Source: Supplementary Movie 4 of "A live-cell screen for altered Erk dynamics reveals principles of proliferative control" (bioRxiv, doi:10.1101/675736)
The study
The authors film Erk kinase activity in single living primary mouse epidermal keratinocytes, screen a library of kinase inhibitors, and test how Erk signalling over time relates to proliferation.

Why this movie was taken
It is a follow-up of the screen, comparing small-molecule inhibitors with neutralizing antibodies against receptors. Five labelled panels, left to right: DMSO (vehicle control), anti c-Met antibody, anti VEGFR2 antibody, pazopanib (VEGFR inhibitor) and GDC-0879 (B-Raf inhibitor). Inhibitors are at 2.5 µM, in medium without growth factors. The grey signal is KTR-BFP, an Erk activity reporter: it is in the nucleus when Erk activity is low and moves to the cytoplasm when Erk is active, so a bright nucleus means low activity and a dark nucleus high activity. The cells also carry a nuclear marker, H2B-RFP, not shown. Spinning-disk confocal, 20X air objective, one frame every 3 min; the clock (hh:mm) runs from 00:00 to 15:21. Exact time of treatment relative to 00:00 is not stated. Scale bar 30 µm.

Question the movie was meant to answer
How does Erk activity in individual keratinocytes behave over time under each treatment, compared with the DMSO control?

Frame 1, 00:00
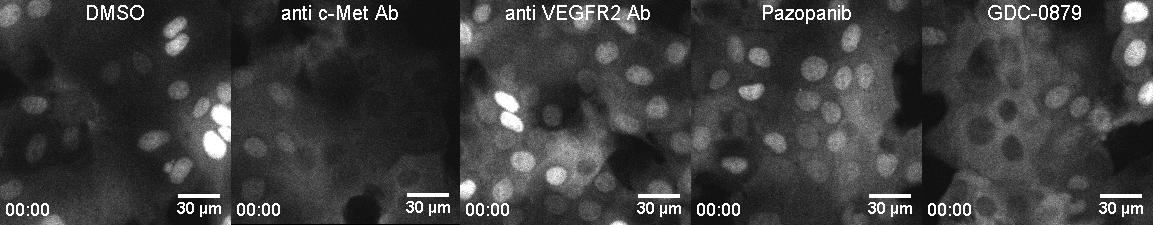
These mouse epidermal keratinocytes form a sheet in which each cell reads out its own Erk activity. Receptors such as EGFR, c-Met or VEGFR2 can act through Ras, Raf and MEK to activate Erk. Active Erk phosphorylates KTR-BFP, which weakens its nuclear import and favours export; when phosphatases win, the reporter returns to the nucleus within minutes. In other work, keratinocytes fire Erk in sporadic pulses, so a single frame catches each cell at one phase. The experiment asks whether blocking a receptor, by antibody or by pazopanib, or binding B-Raf with GDC-0879 changes those dynamics. Raf inhibitors can paradoxically activate Erk in cells with wild-type B-Raf, by promoting Raf dimers.

At this moment, in medium without growth factors, Erk is low in most readable cells under DMSO, anti-VEGFR2 and pazopanib, where KTR is concentrated in nuclei. Under GDC-0879 the cells differ: a cluster has dark nuclei within brighter cytoplasm, hence high Erk, while nearby cells keep KTR nuclear. The anti-c-Met cells express the reporter weakly, but a few show nuclear KTR and some seem to exclude it. Overall brightness varies with expression, so only the nucleus-to-cytoplasm contrast reports activity. Without the treatment time, these differences cannot yet be assigned to the drugs.

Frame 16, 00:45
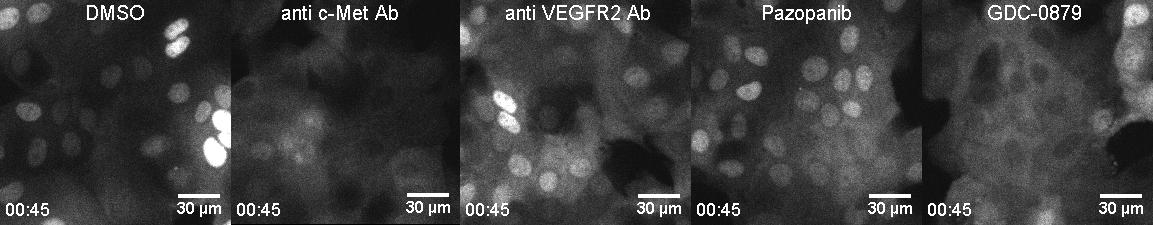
Under anti-VEGFR2, keratinocytes fire brief Erk pulses, so blocking this receptor does not silence the pathway here. The two adjacent cells with the brightest nuclei export KTR together by 00:15 and re-import it by 00:24, a pulse under 20 minutes that comparing only the start and end would miss. Neighbours below them pulse at staggered times: one nucleus has emptied by 00:06, another by 00:15 and a third by 00:24, and all refill by 00:45. The quick reversal suggests that phosphatases and negative feedback soon overcome Erk. The staggering could reflect a local signal, such as the EGFR ligands that carry Erk waves in migrating epithelia (PMC8548211), or independent firing.

Several pazopanib cells also lose nuclear KTR around 00:15, then recover. Most readable DMSO cells stay low; a rounded DMSO cell flattens and two small KTR-filled nuclei appear in its place by 00:45, so it has probably divided. Anti-c-Met cells show a shared rise, with dark nuclei at 00:15 that later fade. Under GDC-0879, high Erk persists through 00:30, then the cluster's contrast weakens towards intermediate activity; two neighbours lose their nuclear KTR, so Erk there probably rises modestly.

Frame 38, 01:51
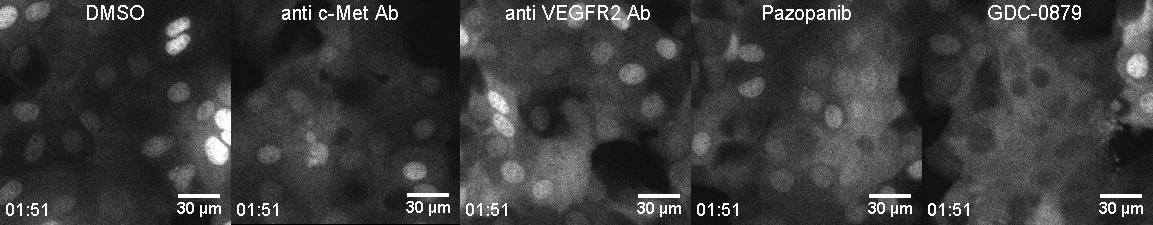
Under anti-VEGFR2, the two brightest adjacent cells fire Erk repeatedly and in step. They export KTR again by 00:57, refill their nuclei by 01:18, discharge at 01:39 and refill by 01:51. With the 00:15 pulse, that is roughly one every 40 minutes, so the pathway recovers quickly after each shut-off. Their synchrony could reflect shared sister-cell history or a common local stimulus. A neighbour below empties its nucleus at 01:06, and another nearby does so at 01:18 as the first recovers, which fits local relay but does not prove it.

Under pazopanib, a cluster of cells loses nuclear KTR from 00:57 and mostly has not regained it by 01:51, so Erk rises there for longer, while other cells stay low. Under GDC-0879, Erk in part of the cluster falls right down before returning: one nucleus fills with KTR from 00:54 and stays bright until about 01:39, and a larger one partly fills around 01:00 to 01:15 but excludes KTR again by 01:51. Cells just above them exclude it throughout, so the drug does not hold every cell high at once. Several anti-c-Met cells now accumulate nuclear KTR, indicating falling Erk. DMSO cells mostly remain low, and one of them rounds up for mitosis from 01:03 and is crossed by a furrow around 01:45.

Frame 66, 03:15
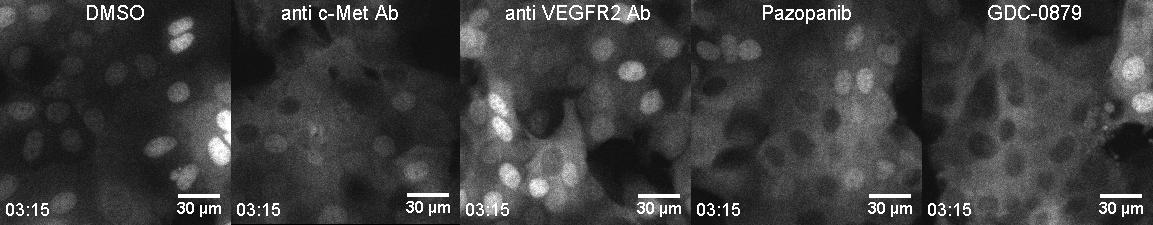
Under pazopanib, Erk activity recurs as pulses, so the longer rise noted earlier was not a permanent switch. The clustered cells refill their nuclei by 02:18, several export KTR together at 02:48, and the reporter is returning by 03:00. At 03:15 two adjacent nuclei are bright while cells around them exclude KTR, so Erk is active in different neighbours at different times.

GDC-0879 cells instead hold dark nuclei across most of the sheet, increasingly distinct after 02:18. This fits sustained paradoxical Raf activation, as another B-Raf inhibitor produces in human keratinocytes (PMC4974650), although the strongly expressing cells at the gap keep KTR nuclear and evidently respond less.

Under anti-VEGFR2, the synchronous pair keeps its rhythm with shallower pulses, partly releasing KTR around 02:30 and again around 03:12, so the interval of roughly 40 to 50 minutes persists while the amplitude falls. A cell beside the gap has high Erk from 02:18 to 02:48, then recovers. Anti-c-Met cells lose nuclear KTR again, mostly after 02:33. In DMSO, the brightest cells partly export KTR by 02:06 and refill by 03:15, so pulses occur without drug, and the dividing cell's two daughters have formed KTR-filled nuclei by about 02:06.

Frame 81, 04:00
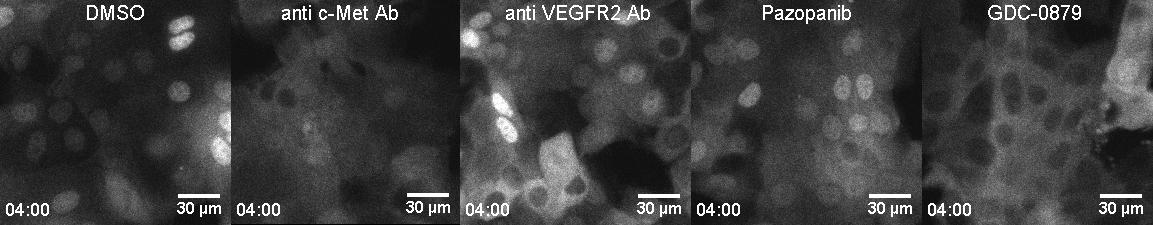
Under anti-VEGFR2, the keratinocyte beside the gap enters mitosis. It excludes KTR sharply from its nucleus at 03:24, loses that boundary by 03:36, then retracts its point and rounds up around a faint dark bar from 03:45. The envelope has broken down, and the bar is probably aligned chromosomes excluding the reporter, so KTR location no longer reports Erk in this cell. The exclusion just before could be an Erk pulse, or phosphorylation of the reporter by a mitotic kinase such as Cdk1.

A DMSO cell does the same almost in parallel: a faint dark nucleus at 03:27 loses its outline by about 03:36, and the cell then contracts into a bright, rounded body. Entry into mitosis thus needs no drug.

Its anti-VEGFR2 counterpart's neighbours keep pulsing: two nuclei below dim by 03:30, partly refill by 03:45, and are dark at 04:00, along with a third. The bright pair partly discharges around 03:45 and recovers, again some 40 minutes after its last pulse. A strongly nuclear DMSO cell also discharges around 03:54, while most others remain low. Pazopanib cells mostly return to low Erk, with one brief exclusion at 03:54. GDC-0879 cells stay high, and even the strongly expressing cells at the gap lose nuclear contrast. Some anti-c-Met nuclei darken again from 03:45.

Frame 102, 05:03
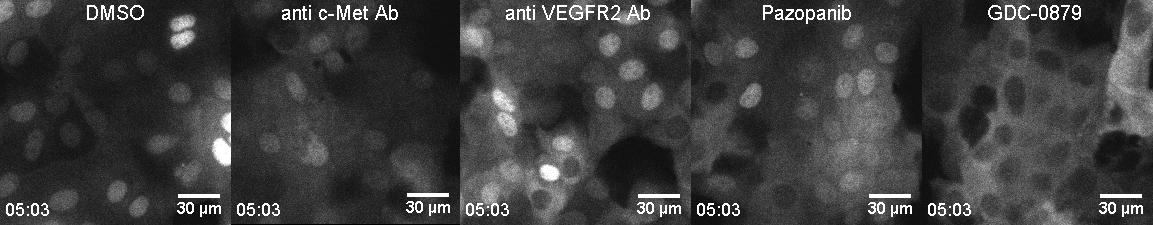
Under anti-VEGFR2, the mitotic keratinocyte completes division: a furrow separates two daughters by 04:12, and both concentrate KTR in compact new nuclei by 04:30, about an hour after the envelope broke down. Rebuilt envelopes restore nuclear import, so KTR can report Erk again, and the strong accumulation suggests low activity. The daughters then diverge: the lower one loses its nuclear KTR at 04:42 and regains it by 05:03, while the upper one discharges around 04:57. Shared inheritance therefore does not keep their pulses synchronized. Nearby cells on the other side of the gap show high Erk around 04:12, but nearly all return to low activity by 04:54.

The dividing DMSO cell also produces two KTR-filled daughter nuclei by 04:33, and these stay nuclear. Elsewhere in DMSO, one cell briefly empties its nucleus at 04:21 and the strongly nuclear left-hand cell pulses again around 04:48.

Pazopanib-treated clustered cells discharge together at 04:12 and again at 04:42, recovering each time. An anti-c-Met pair excludes KTR again at 04:42, then recovers. GDC-0879 cells instead maintain exclusion, and there too a cell divides: a poorly expressing one contracts into a dark, rounded body by 04:45 and pinches into two by 04:57, so sustained high Erk around it does not prevent mitosis.

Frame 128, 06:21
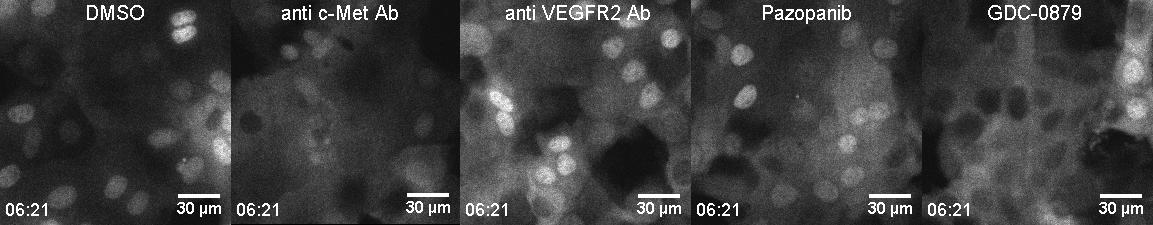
Under GDC-0879, Erk falls in the two strongly expressing cells beside the gap while most of the sheet keeps KTR out of its nuclei. The upper cell starts re-importing the reporter by 05:15 and is clearly nuclear by 05:42; its lower neighbour follows by 06:09, and both stay nuclear at 06:21. The drug therefore does not lock every cell into high activity. These cells may have less Raf activation or stronger feedback, or abundant KTR may outpace its phosphorylation by Erk.

Under anti-VEGFR2, the daughter cells discharge together around 05:30, but the lower one refills sooner. The upper one partly exports KTR again at 06:09, so kinship gives only occasional synchrony. The nearby bright pair discharges separately, around 05:42, and recovers by 06:21.

Pazopanib-treated clustered cells lose nuclear contrast around 05:30 and partly regain it by 05:54. Several anti-c-Met cells export KTR by 05:30, with incomplete recovery. DMSO cells mostly remain low, though the brightest cells at the edge of view lose nuclear contrast by 06:21, consistent with a pulse.

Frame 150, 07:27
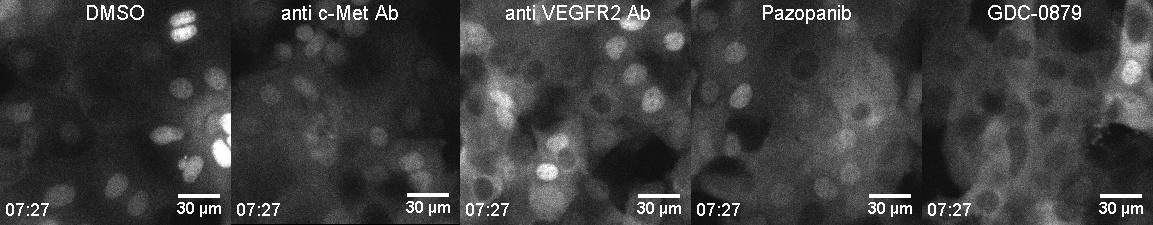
Under anti-VEGFR2, the two daughters beside the gap and the neighbour on their right fire Erk partly in step and partly alone, so neither kinship nor contact imposes one rhythm. The lower-left daughter discharges first, around 06:24 to 06:27, and refills by 06:33 as the right-hand cell excludes KTR. The upper daughter and the right-hand cell then empty by 06:54 and the lower-left follows by 07:00, so all three exclude KTR at 07:03. The lower-left is nuclear again by 07:15, while the right-hand cell excludes once more by 07:27. Discharges only 20 to 35 minutes apart imply that feedback fades quickly. The staggered order could be relay or independent firing. The bright pair weakens only slightly.

Pazopanib-treated clustered cells fire together around 06:54, then lose that sharp exclusion, while one cell above stays excluded from 06:42. Under GDC-0879, a second cell in the sheet enters mitosis: its sharply excluded nucleus loses contrast after 06:39, the cell draws up into a uniform column, and by 07:27 it is pinching in two. At the gap, the lower of the two cells that had turned low exports KTR after 06:54 while its upper neighbour stays nuclear. Anti-c-Met cells mostly regain nuclear KTR, with brief exclusions around 06:54 to 07:06. In DMSO, the edge cells refill strongly by 06:42 just as the strongly nuclear left-hand cell discharges until about 07:06.

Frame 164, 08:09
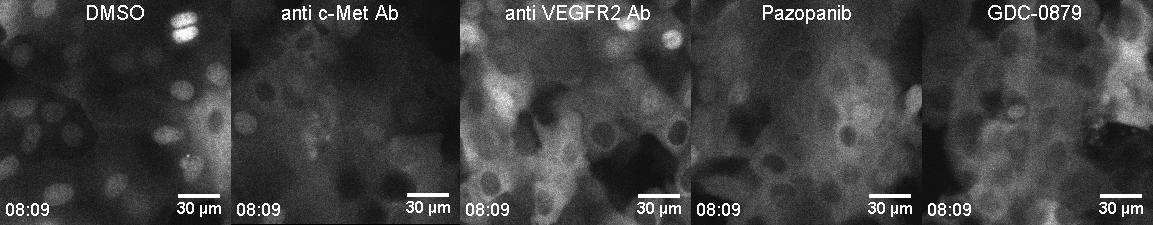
Under anti-VEGFR2, Erk activation becomes much more widespread, with cells joining one after another. The lower-left cell of the trio beside the gap exports KTR by 07:33, its upper neighbour by 07:42, and the right-hand cell stays excluded until about 08:03, then begins refilling. The lower-left nucleus partly refills at 07:48 but loses its contrast again. Cells across the gap follow by 08:03, while two bright nuclei at the far edge stay low. This order fits a paracrine relay, perhaps through EGFR ligands, though a shared disturbance could also recruit them.

Pazopanib cells also switch on progressively: the upper cluster excludes KTR at 07:33 and again at 08:03, and lower cells join from 07:54. Several anti-c-Met cells export KTR from 07:54. In DMSO, the strongly nuclear left-hand cell pulses around 07:57 and the bright edge cells discharge by 08:03, while the bright pair stays nuclear.

Under GDC-0879, the mitotic cell in the sheet finishes dividing: two daughters lie one above the other by 07:33, and the upper one rebuilds a nucleus that fills with KTR from about 07:51. The new nucleus imports the reporter although surrounding cells exclude it, so Erk is probably low just after division, or the fresh reporter has yet to be phosphorylated. At the gap, the upper strongly expressing cell loses nuclear KTR around 07:48, so its long low phase also ends.

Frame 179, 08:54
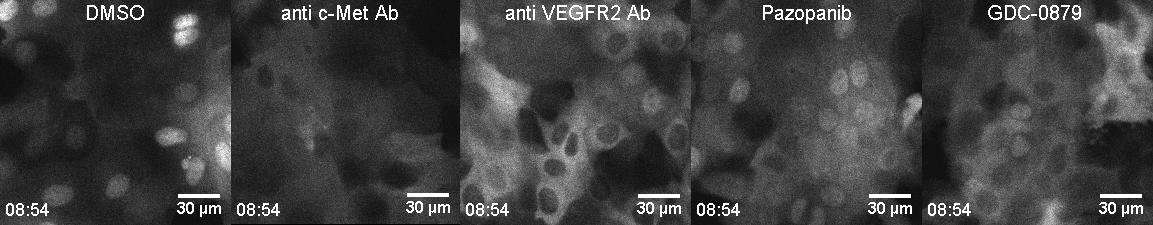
Under anti-VEGFR2, the trio beside the gap shows how pulses can lengthen. By 08:18 the upper and lower-left cells have strongly re-imported KTR while the right-hand cell excludes it. The upper nucleus then empties by 08:24 and the lower-left by 08:30, about 6 minutes apart. The upper and right-hand cells stay excluded to 08:54, longer than earlier pulses, whereas the lower-left relaxes to intermediate contrast at 08:45 to 08:51 and discharges again at 08:54. The sequence suits short-range ligand relay, although staggered independent firing remains possible. The far-edge nuclei that had stayed low also empty by 08:54, as cells between them and the gap refill, so activity shifts rather than rising everywhere.

Pazopanib-treated clustered cells fire together around 08:24, then regain nuclear KTR by 08:48; below them two small nuclei appear side by side from 08:33 where a poorly expressing cell had lost its nuclear outline about an hour earlier, probably a division. Under GDC-0879, the lower daughter also fills its nucleus from about 08:15, more weakly than its sister. Both stay nuclear at 08:54 amid neighbours that exclude KTR, so low Erk here follows division. In DMSO, an edge cell dims around 08:24 and recovers, and the left-hand cluster discharges around 08:54. Some anti-c-Met cells still exclude KTR.

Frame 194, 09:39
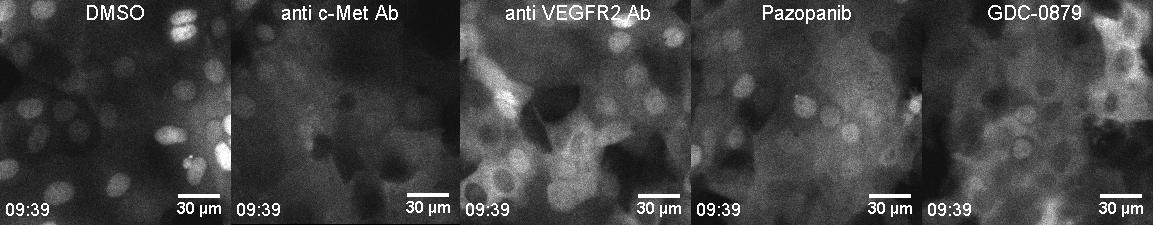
Under anti-VEGFR2, the trio beside the gap switches Erk off one cell at a time, so even its longer activity is self-limiting: phosphatases or feedback take longer to win, but they do. The lower-left cell loses exclusion by about 09:06, the upper by 09:12 and the right-hand cell, excluded longest, by about 09:21. The lower-left cell then fires again by 09:27, with the cell beneath it also excluded but the upper cell strongly nuclear. As the lower-left fades, the upper releases its KTR and the right-hand cell excludes by 09:36. A pulse therefore does not recruit all touching cells at once; the delays fit relay with refractory neighbours or independent firing. The far-edge cells have also recovered.

Pazopanib-treated cells keep pulsing: the upper pair loses nuclear KTR around 09:09, regains it by 09:24 and loses contrast again by 09:39. Under GDC-0879, most of the sheet and the strongly expressing cells at the gap exclude KTR, while the two daughter cells remain low, more than an hour after rebuilding their nuclei. The DMSO left-hand cluster regains nuclear KTR by 09:09, confirming a transient rise. Anti-c-Met exclusions mostly fade.

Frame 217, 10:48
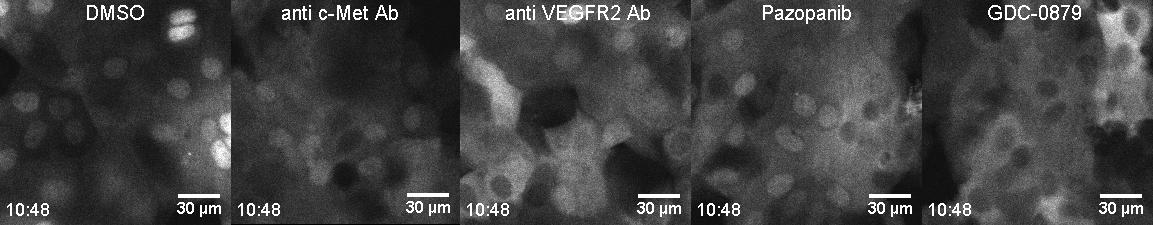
Under anti-VEGFR2, three adjacent keratinocytes just below the gap pass through a shared low-Erk phase and then leave it one after another. All three concentrate KTR in their nuclei from 09:51 to 10:12. The side-by-side pair loses this by 10:24, while the cell below stays strongly nuclear and then flips to clear exclusion by 10:36. Such a switch within 12 minutes points to abrupt Erk activation, with a threshold-like step upstream a likely cause. By 10:48 all three sit near intermediate activity. The bright cell across the gap had already released nuclear KTR by 10:03, so the order again fits either local relay or independent firing.

Under DMSO, the strongly nuclear left-hand cell discharges around 10:03, an hour after its last pulse, and two other nuclei lose their KTR between 10:36 and 10:48, so repeated pulsing needs no drug. Pazopanib-treated clustered cells lose nuclear KTR around 10:03; some recover by 10:48 as neighbours to their right exclude it. Anti-c-Met cells show widespread exclusion at 10:03, then mostly return to low activity. Under GDC-0879, the two daughter cells lose their nuclear KTR by about 10:12, some two hours after rebuilding their nuclei, so the low state that follows division is transient.

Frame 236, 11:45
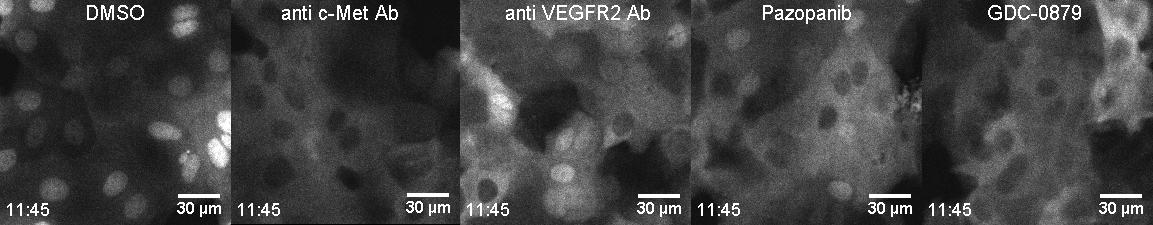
Under anti-VEGFR2, the three keratinocytes below the gap complete a full Erk pulse in about 40 minutes. All concentrate KTR by 11:06; the upper-left and lower cells exclude it by 11:18 while their upper-right neighbour stays nuclear, then that cell empties by 11:27. All refill by 11:45. The staggered start again fits either relay or independent firing, but the shared recovery shows that feedback still resets these cells. A cell to their lower left pulses faster: dark at 10:48, it loses exclusion at 10:57, regains it by 11:06, then fades and excludes KTR again by 11:36.

Anti-c-Met cells instead build a broad, longer Erk rise. The upper-left cluster empties by 11:06, lower neighbours follow by 11:27, and most readable nuclei remain dark at 11:45. The spread suggests recruitment through a shared signal, evidently without needing c-Met if the antibody blocks it effectively.

Pazopanib cells fire at 11:27 and again, more widely, at 11:45. DMSO edge cells discharge around 11:06 and refill by 11:27; GDC-0879 keeps most cells high.

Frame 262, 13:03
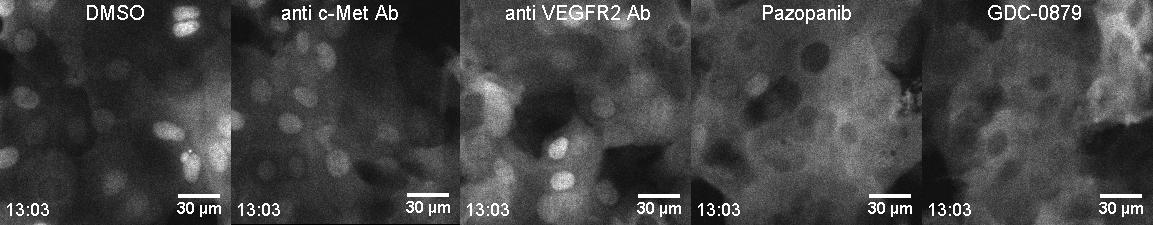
Under anti-c-Met, the broad Erk rise ends almost as collectively as it began. Nuclear exclusion has faded by 11:57, nuclei refill faintly by 12:12, and most readable cells concentrate KTR strongly by 12:51 to 13:03. Feedback, loss of a shared stimulus, or both could explain this group reset; the preceding rise was a long pulse, not a stable state. During the reset a poorly expressing cell divides: its dark nucleus loses its outline by 11:48, the cell rounds up by 12:12, splits around 12:30 to 12:36, and both daughters fill their nuclei with KTR by 12:54.

Under anti-VEGFR2, the bright pair beside the gap stays low until 12:24, then both nuclei empty sharply by 12:36 and reach intermediate contrast by 12:51. The upper cell below the gap had already fired, excluding KTR at 12:24, and refills as the pair discharges. This order fits relay or independent firing.

In DMSO, the left-hand cell discharges around 12:12 and adjacent edge cells discharge together by 12:36, mostly recovering by 13:03, so local synchrony needs no drug. Pazopanib-treated clustered cells recover by 12:24, then exclusion spreads through other cells by 13:03. GDC-0879 cells mostly maintain exclusion, with softer contrast, so high activity persists without comparable resets.

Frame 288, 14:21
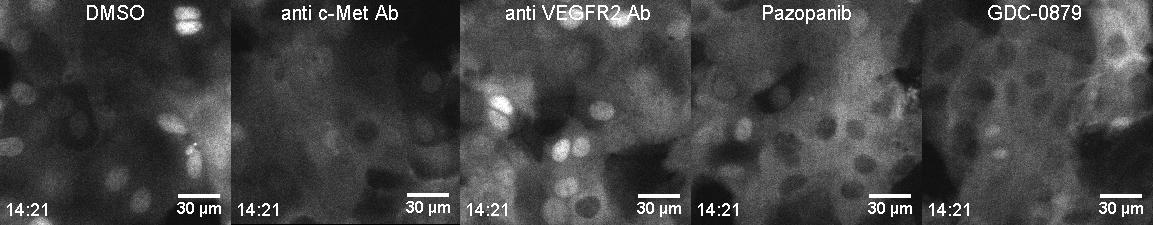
Under anti-VEGFR2, the three keratinocytes below the gap fire Erk out of step, and the order changes. The upper-left cell releases KTR first, from 13:15; the lower cell is still strongly nuclear then but excludes it by 13:30. By 13:42 the upper-left nucleus has refilled while its upper-right neighbour loses contrast, yet at 13:54 the upper-left has discharged again. All three are nuclear by 14:21. With no fixed leader, a one-way relay from a single source looks less likely; mutual signalling or independent firing both still fit.

Anti-c-Met cells leave their shared low phase: several nuclei darken between 13:30 and 13:54 as others stay nuclear, and most have little contrast by 14:21, so another, patchier rise follows. Pazopanib cells renew exclusion from 13:30, spreading to lower cells by 14:09. A DMSO edge cell empties its nucleus by 13:54 beside low neighbours.

Most GDC-0879 cells keep Erk high while another of them divides. Its dark nucleus is still sharp at 13:27 and gone by 13:33; reporter then fills the whole cell until two small KTR-filled daughter nuclei form at 14:15 and brighten by 14:21, a mitosis of about 45 minutes. Two neighbours below hold modest nuclear KTR around 13:57 to 14:09 and lose it by 14:21, a brief fall in Erk without division.

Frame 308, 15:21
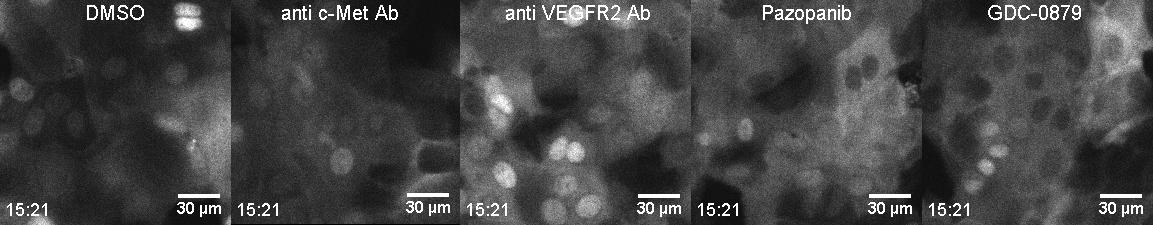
Under GDC-0879, the two new daughters fill their nuclei strongly with KTR by 14:45, although most of the sheet keeps excluding it. As in the earlier division here, the rebuilt nuclei import the reporter, so Erk is probably low just after mitosis despite the drug. The upper daughter is already releasing KTR by 15:15. The two neighbours below, which had dipped briefly before, become nuclear again together from 14:45 and stay so at 15:21; I saw no mitosis there, so their Erk probably falls through locally lost upstream input or weaker paradoxical Raf activation.

Under anti-VEGFR2, the upper-left cell of the trio below the gap loses nuclear KTR by 14:51 and refills by 15:21, while the adjacent upper-right cell stays low throughout. The lower cell discharges by 14:42 and recovers by 15:00. A pulse therefore need not recruit even a touching neighbour, which argues against obligatory relay.

Pazopanib's broad Erk rise collapses by 14:51, but two adjacent cells renew exclusion from 15:00. DMSO edge cells discharge together by 15:12. Anti-c-Met exclusion at 15:00 gives way to low activity, clearest in one strongly nuclear cell. Pulsing thus continues under both antibodies and pazopanib.

